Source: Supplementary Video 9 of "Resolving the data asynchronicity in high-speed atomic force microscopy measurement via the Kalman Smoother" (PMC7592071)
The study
HS-AFM scans a surface with a fine probe, one pixel after another, so a molecule can move while a single frame is recorded. The authors test statistical methods, the Kalman filter and smoother, that estimate each whole image from data taken before, during and (smoother only) after that time. They use simulated movies and real recordings.

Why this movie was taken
It is a real-data test. The sample is the cytoplasmic domain of the bacterial flagellar biosynthesis protein FlhA (FlhAC), a single molecule on a surface. This is a computed movie: a short raw HS-AFM recording (26 frames) processed with the Kalman smoother, system-noise parameter q = 0.01. There is one panel, 60 × 60 pixels, 0.983 nm per pixel (about 59 nm across); axes are in pixels. Colour is height, from black (low) to white (high), on a bar from 36 to 45 without a printed unit; it is not fluorescence. Black lines are height contours. No clock is printed and the frame interval is not given. The file has 24 frames.

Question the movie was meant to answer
After this processing, what shape does the molecule have in each frame, how does it change, and how noisy is the image?

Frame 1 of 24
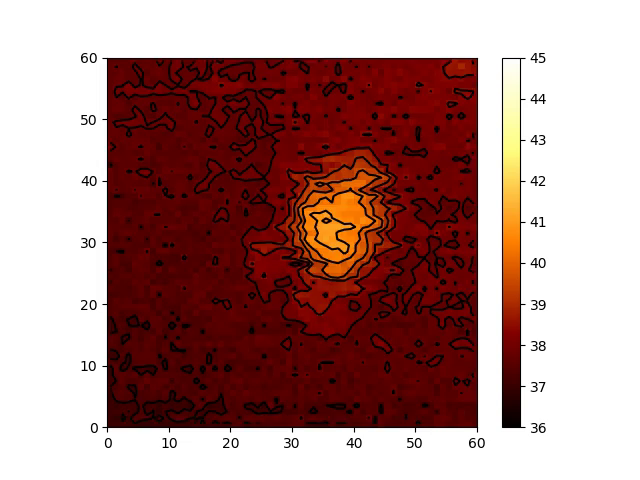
FlhAC is the cytoplasmic part of FlhA, a membrane protein of the flagellar type III export gate. Structural work shows four domains (D1–D4) joined to the membrane part by a flexible linker. In cells, nine copies form a ring beneath the gate, where they dock chaperone-bound subunits and help decide which proteins are exported as the flagellum grows. Crystal structures and simulations show open and closed forms, so the domains can shift relative to one another (PMC9431611). Here one isolated molecule, without its membrane anchor or ring partners, is followed to see what shape it takes and how it moves.

At the start FlhAC appears on the surface as one compact, slightly elongated dome, rising about 3–3.5 scale units (probably nanometres) above its support. It has a single off-centre summit, with no ring, central pore or separate domains resolved. Its main body spans roughly 15–20 nm, wider than a monomer should be, probably because the probe broadens it and the smoother blends neighbouring times. The low apron at one end is probably such a blend: the unprocessed scan nearest this time shows a full-height lobe there, making the molecule about 30 nm long, so the compact dome understates how extended FlhAC was. The fainter side shoulder could be a flexible segment or blurred motion. The ragged flanks may reflect movement between scan lines or residual noise, since the bare surface varies only slightly.

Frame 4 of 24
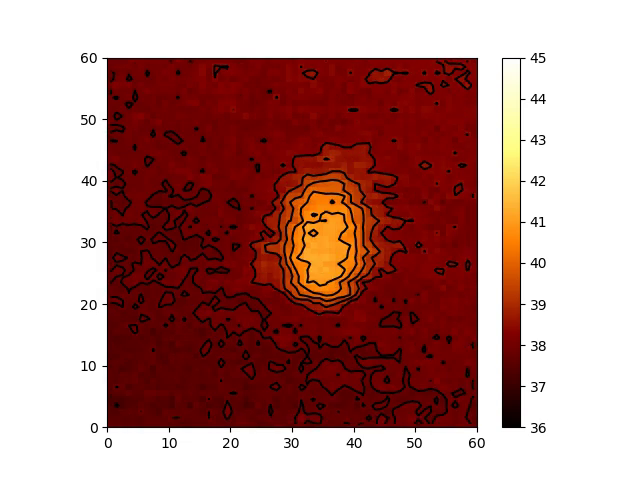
FlhAC first draws in an extended end, then its dome shifts a few nanometres back toward the vacated area, without coming apart or showing separate domains. The low apron disappears by the second frame and the near edge retreats slightly; the dome then advances about 3–4 nm toward that side, while its opposite flank moves less. Its overall length hardly changes, about 22 nm, but the high plateau lengthens by about 3 nm and the body fills out, yet the peak does not rise, so the protein has not simply stood up on the surface.

The unprocessed scans support the retraction: a full-height lobe stands at the apron in the first scan and bare surface replaces it in the next. The apron was therefore the smoothed trace of a real but brief extension. The lobe probably folded back against the body, or the molecule moved while being scanned.

Weakly held by the substrate, the molecule is then probably sliding or rocking by thermal motion, perhaps nudged by the probe. A domain shift between open and closed forms could also spread the high region, but a single dome cannot distinguish these. A low rim persists behind and a small side shoulder becomes clearer; either could be a mobile segment or blended neighbouring positions.

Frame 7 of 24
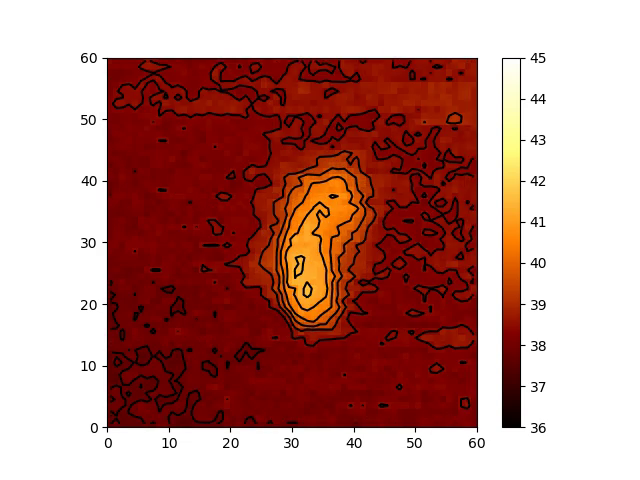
FlhAC goes from a plump oval to a longer, bent body of unequal thickness, the first hint of internal structure. Its leading end pushes out about 5–6 nm in one quick step, appearing first as a lower ledge, filling to nearly full height, then drawing back about 2 nm. The trailing end stays in place and even spreads slightly sideways, so the footprint lengthens from about 22 to 27 nm. The summit becomes a narrow ridge toward the leading end, joined to a lower, broader lobe behind. The peak does not rise once the slightly higher baseline is allowed for.

Simple sliding should have lowered the trailing end, so the molecule has probably pivoted, or its domains have moved apart by hinge motion like that known between open and closed forms. The two lobes cannot be assigned to D1–D4. In the unprocessed recording the change falls between two successive scans, from about 21 to 30 nm long, with both ends high in the second. The stretch is therefore not made by blending; the smoother softens it into the ledge. Movement while that one scan was recorded could still distort its length.

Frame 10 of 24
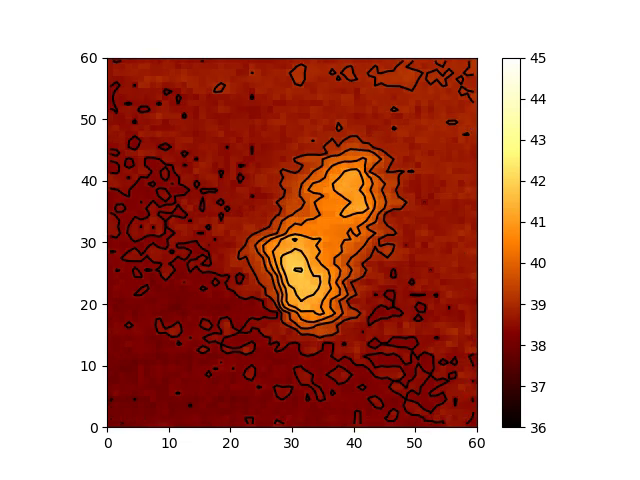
FlhAC resolves into two unequal lobes joined by a continuous bridge, so the bent body now has a clear internal division. The trailing lobe first gains its own summit, then the ridge between the two sinks. Finally the small lobe swings a little farther outward, while the larger one broadens on the opposite side at the waist. The larger lobe's outer end barely moves, so the extra length comes from the trailing side, the reverse of the previous step.

Only the small lobe clearly gains height, by about half a unit above the surface; the larger one hardly changes once the rising baseline is removed. A single body shifting from one place to another should have lowered one end as the other rose, so simple sliding now looks less likely. Domains probably separated around a hinge or flexible segment. The summits lie about 16 nm apart, wider than expected within one compact FlhAC monomer, so an extended linker or a second bound molecule remains possible. Blending of one hopping body is unlikely: each unprocessed scan of this period already holds both lobes, about 13–16 nm apart, with a lower bridge between them.

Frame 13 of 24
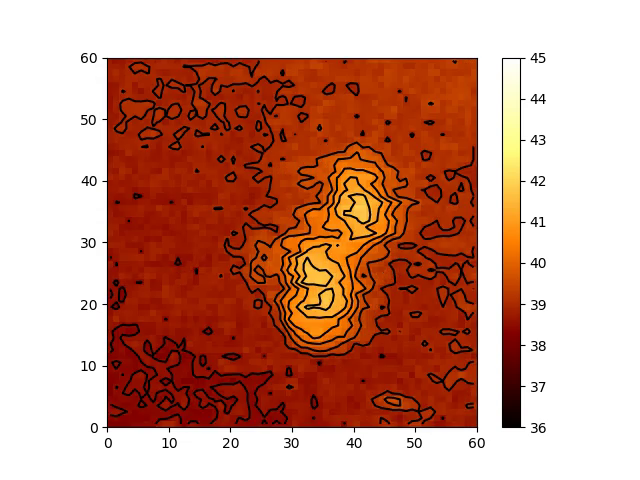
FlhAC keeps its two-lobed form but rearranges within it: the lobes first draw together, then become distinct again. The small lobe's summit moves about 3–4 nm inward while the bridge fills, so the outward swing noted earlier was not lasting. The larger lobe then extends about 4–5 nm at its outer end, and the neck narrows. The summits finish roughly 12–13 nm apart. The lobes become nearly equal in height, mainly because the larger one, spreading lengthwise, sinks by almost half a unit relative to the surface, while the small one rises by a quarter unit; the climbing baseline hides the fall.

This back-and-forth suits two compact units on a flexible connection, jostled by thermal motion or the probe, rather than one irreversible opening. The unprocessed scans show the same approach and re-separation, with both lobes high within single scans, so blending of a single hopping body is unlikely. The nearly equal heights also keep a second FlhAC molecule possible.

The larger lobe's new double summit is probably not two domains: the division follows a straight step along the scan direction, suggesting movement between scan lines.

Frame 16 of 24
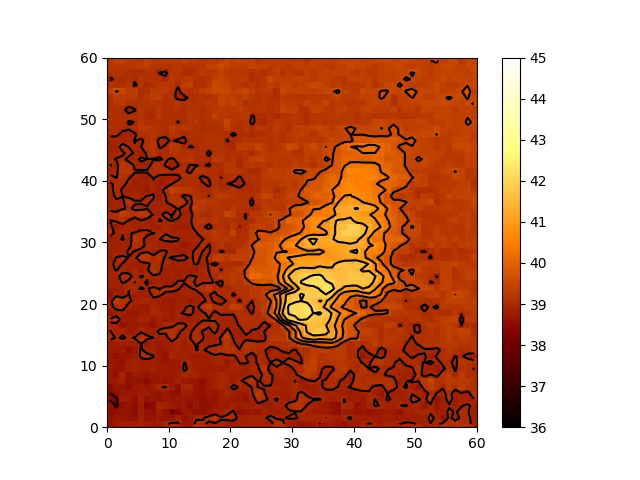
FlhAC loses its sharp two-lobed form as the units draw closer and the gap between them fills. The small lobe's summit moves about 4 nm inward, leaving the summits roughly 11 nm apart, measured to the middle of the larger lobe. The neck thickens on one side, and by the end the larger lobe's high region spreads sideways as a shoulder beneath the small lobe. The larger lobe also rises, beyond the slight baseline drift, and is clearly the taller again.

This second approach supports a reversible, flexible connection. The nearest unprocessed scan shows it more fully: the molecule is a broad body about 26 nm long, its two summits side by side and only about 7 nm apart. The units have probably rotated or packed against each other, though this need not be the closed form known from crystals, and two touching molecules would look similar.

The small lobe's outer end thins into a low apron, which spreads a few nanometres beyond its old outline in the last frame. That scan shows almost bare surface there, so the spread is probably not a mobile segment at this moment but a coming position blended in by the smoother. The straight steps along the scan lines still warn against reading the small summits as domains.

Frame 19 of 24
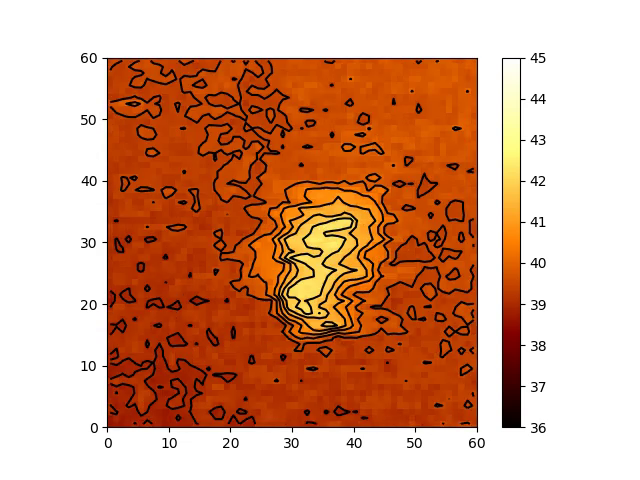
FlhAC briefly stretches, then pulls in from a lobed form to one compact body with a continuous high ridge, reversing much of the earlier opening. The small lobe first rises and spreads outward, while the larger lobe's outer end sinks to a low ledge. The outer apron then falls almost to background in a single step, the bridge fills, and the lost outer end rises again. The footprint shortens from about 35 to 25 nm.

The stretch was real but lasted about one scan. In the unprocessed recording a lobe stands nearly full height where the apron lies, making the molecule about 36 nm long, and the next scan finds bare surface there. The smoother spread this single event into a low apron over neighbouring frames, so the apron's low height does not mean a thin, low-lying segment. A unit probably swung out and folded straight back, although movement during that scan could lengthen its image.

The two units have then probably packed together on their flexible connection, since the unprocessed scan also shows one compact high body, about 24 nm long; two touching molecules could also give one ridge. The ridge's zigzag edges follow the scan lines, so they suggest remaining motion or noise rather than domains.

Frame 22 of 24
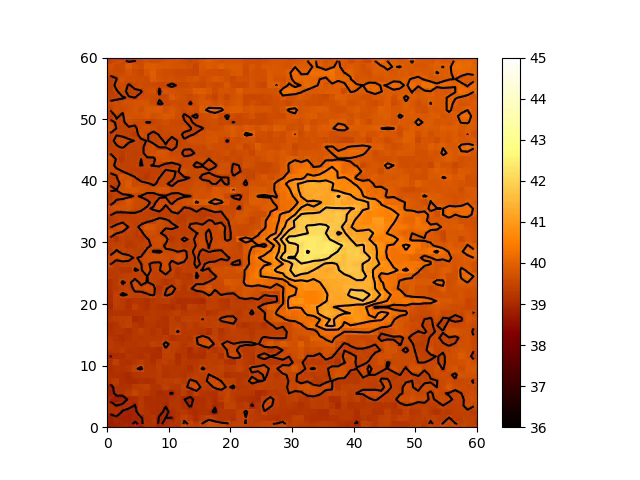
FlhAC's compact packing does not last: one half of the ridge leaves its place, and the protein becomes a broad, lopsided dome. The ridge first splits into two summits about 8–9 nm apart. One unit then drops by roughly 1.5 scale units to a ledge in a single frame, while the other keeps its height. Finally a new high arm rises beside that ledge, about 8 nm from the lost summit, and the remaining summit shifts a few nanometres the opposite way.

This sequence suggests that the mobile unit swung around the steadier one, or that the whole protein rotated on the surface, driven by thermal motion or the probe. Two touching molecules, one of them hopping, remain possible. The ledge is probably the smoother's trace: in the unprocessed recording the unit stands full height in one scan and its place is nearly bare in the next. In that next scan the rest of the molecule reaches out sideways, which gives the broad flank here, and a lobe stands at the new arm's position only in the scan after that. The reorientation therefore took about two scans, and this dome blends its stages.

The drop ends along a straight scan line, so movement probably occurred during scanning. A small patch beyond the mobile end spans only a few lines of one unprocessed scan, so it was a brief excursion or noise, not a domain.

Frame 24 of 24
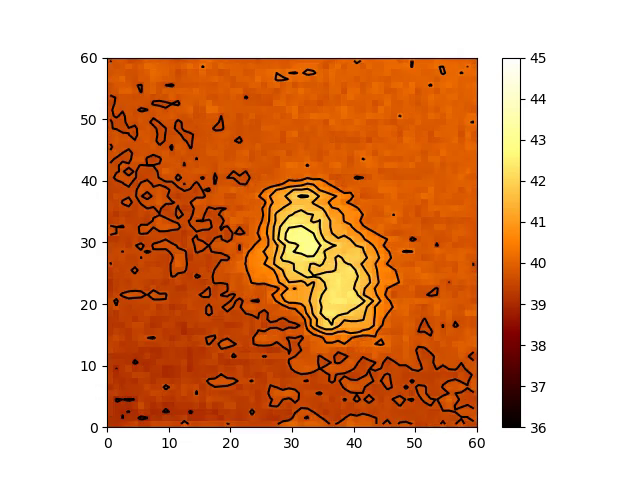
FlhAC settles into a compact two-lobed form, with its swung unit now beside the steadier one. The ragged side flank falls to background in one frame, and the high arm consolidates into a second lobe that rises by about 1 scale unit over the two frames, while the background hardly changes. The steadier unit also rises, to about 3 units above the surface, but its summit moves only 1–2 nm. The summits end about 10 nm apart, with a shallow saddle between them.

The flank appears in only one unprocessed scan, so it was a brief excursion or scan noise. The old ledge does not simply fade: it dips, then becomes the low side of the broadening second lobe. Both lobes sharpen together in nearly fixed places, and two successive unprocessed scans show the same two lobes about 10–11 nm apart along almost the same line. The molecule has therefore probably paused, which lets the smoother combine consistent data.

Over the movie, FlhAC repeatedly extends and repacks, as expected for units on a flexible connection. One molecule opening and closing remains plausible, but two touching molecules are not excluded, and neither lobe can be assigned to D1–D4.

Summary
FlhAC, the cytoplasmic part of a flagellar export-gate protein, is known from structural work to have four domains that can shift between open and closed arrangements, and a flexible linker to the membrane part (PMC9431611). Here it moved on a surface without its membrane anchor or its ring. No frame interval is given, so times are frame numbers.

It appeared first as one compact dome (frame 1), though the unprocessed scan then was extended; it drifted slightly, and lengthened into a bent, unequal body by frame 7. By frame 10 it had two lobes, which drew together and separated again, ending about 12–13 nm apart in frame 13. They approached by frame 16, and after a brief stretch, essentially one scan long, the protein packed into one ridge in frame 19. One unit then dropped, and a high region rose beside it (frames 20–22), settling into a two-lobed form by frame 24.

Thermal motion of units on a flexible connection, perhaps nudged by the probe, is the likely driver. Two touching molecules remain possible.

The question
The movie answers this largely, for overall shape: a dome in frame 1, a bent body in frame 7, two joined lobes in frame 13, a compact ridge in frame 19 and two closer lobes in frame 24. The changes are reversible rather than a single opening. Individual domains are not resolved.

Pixel-to-pixel noise on the bare surface is about 0.15–0.25 units, roughly half that of the unprocessed recording (0.25–0.5), beside a molecule about 3 units high. The baseline rises about 2 units, so absolute brightness misleads. The cost is time: each frame draws on about four or five scans, so one-scan events become low aprons or ledges (frames 1, 16–17 and 21–22). The main lobes are present within single unprocessed scans and are not made by smoothing. Flanks stepped along scan lines (frames 1, 19) show remaining noise or motion.

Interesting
1. FlhAC extended and repacked more than once. Single unprocessed scans run from about 21–24 nm long (scans 2–5, 18–20) to 30 nm (scans 1, 6) and 36 nm (scan 17), with changes between successive scans. This could reflect switching between open and closed forms, though the link to those forms is uncertain (low to moderate confidence). Compare hinge mutants or disulfide-locked forms in longer raw recordings, and check domain distances by single-molecule FRET.

2. The lobes stood mostly about 8–16 nm apart, wide at its upper end for domains of one compact monomer. This could mean an extended linker segment or a second FlhAC, perhaps a pair using ring contacts, although FlhAC of about 43 kDa is a monomer in solution (PMC8166844). Apparent volume varies but neither doubles nor halves, so a second molecule probably did not arrive or leave; two throughout remain possible, because the probe inflates volume. Compare particle volume with a known monomer, measure mass by mass photometry, and test linker-deleted and ring-interface mutants.

3. The line joining the lobes differed by about 60° between frames 13 and 24, most of the turn falling in frames 20–23, while the molecule stayed in nearly the same place. One unit may be held by the surface while the other swings, but whole-molecule rotation is possible (low confidence). Vary probe force and surface chemistry, or tether one end and mark the other with a bulky tag.

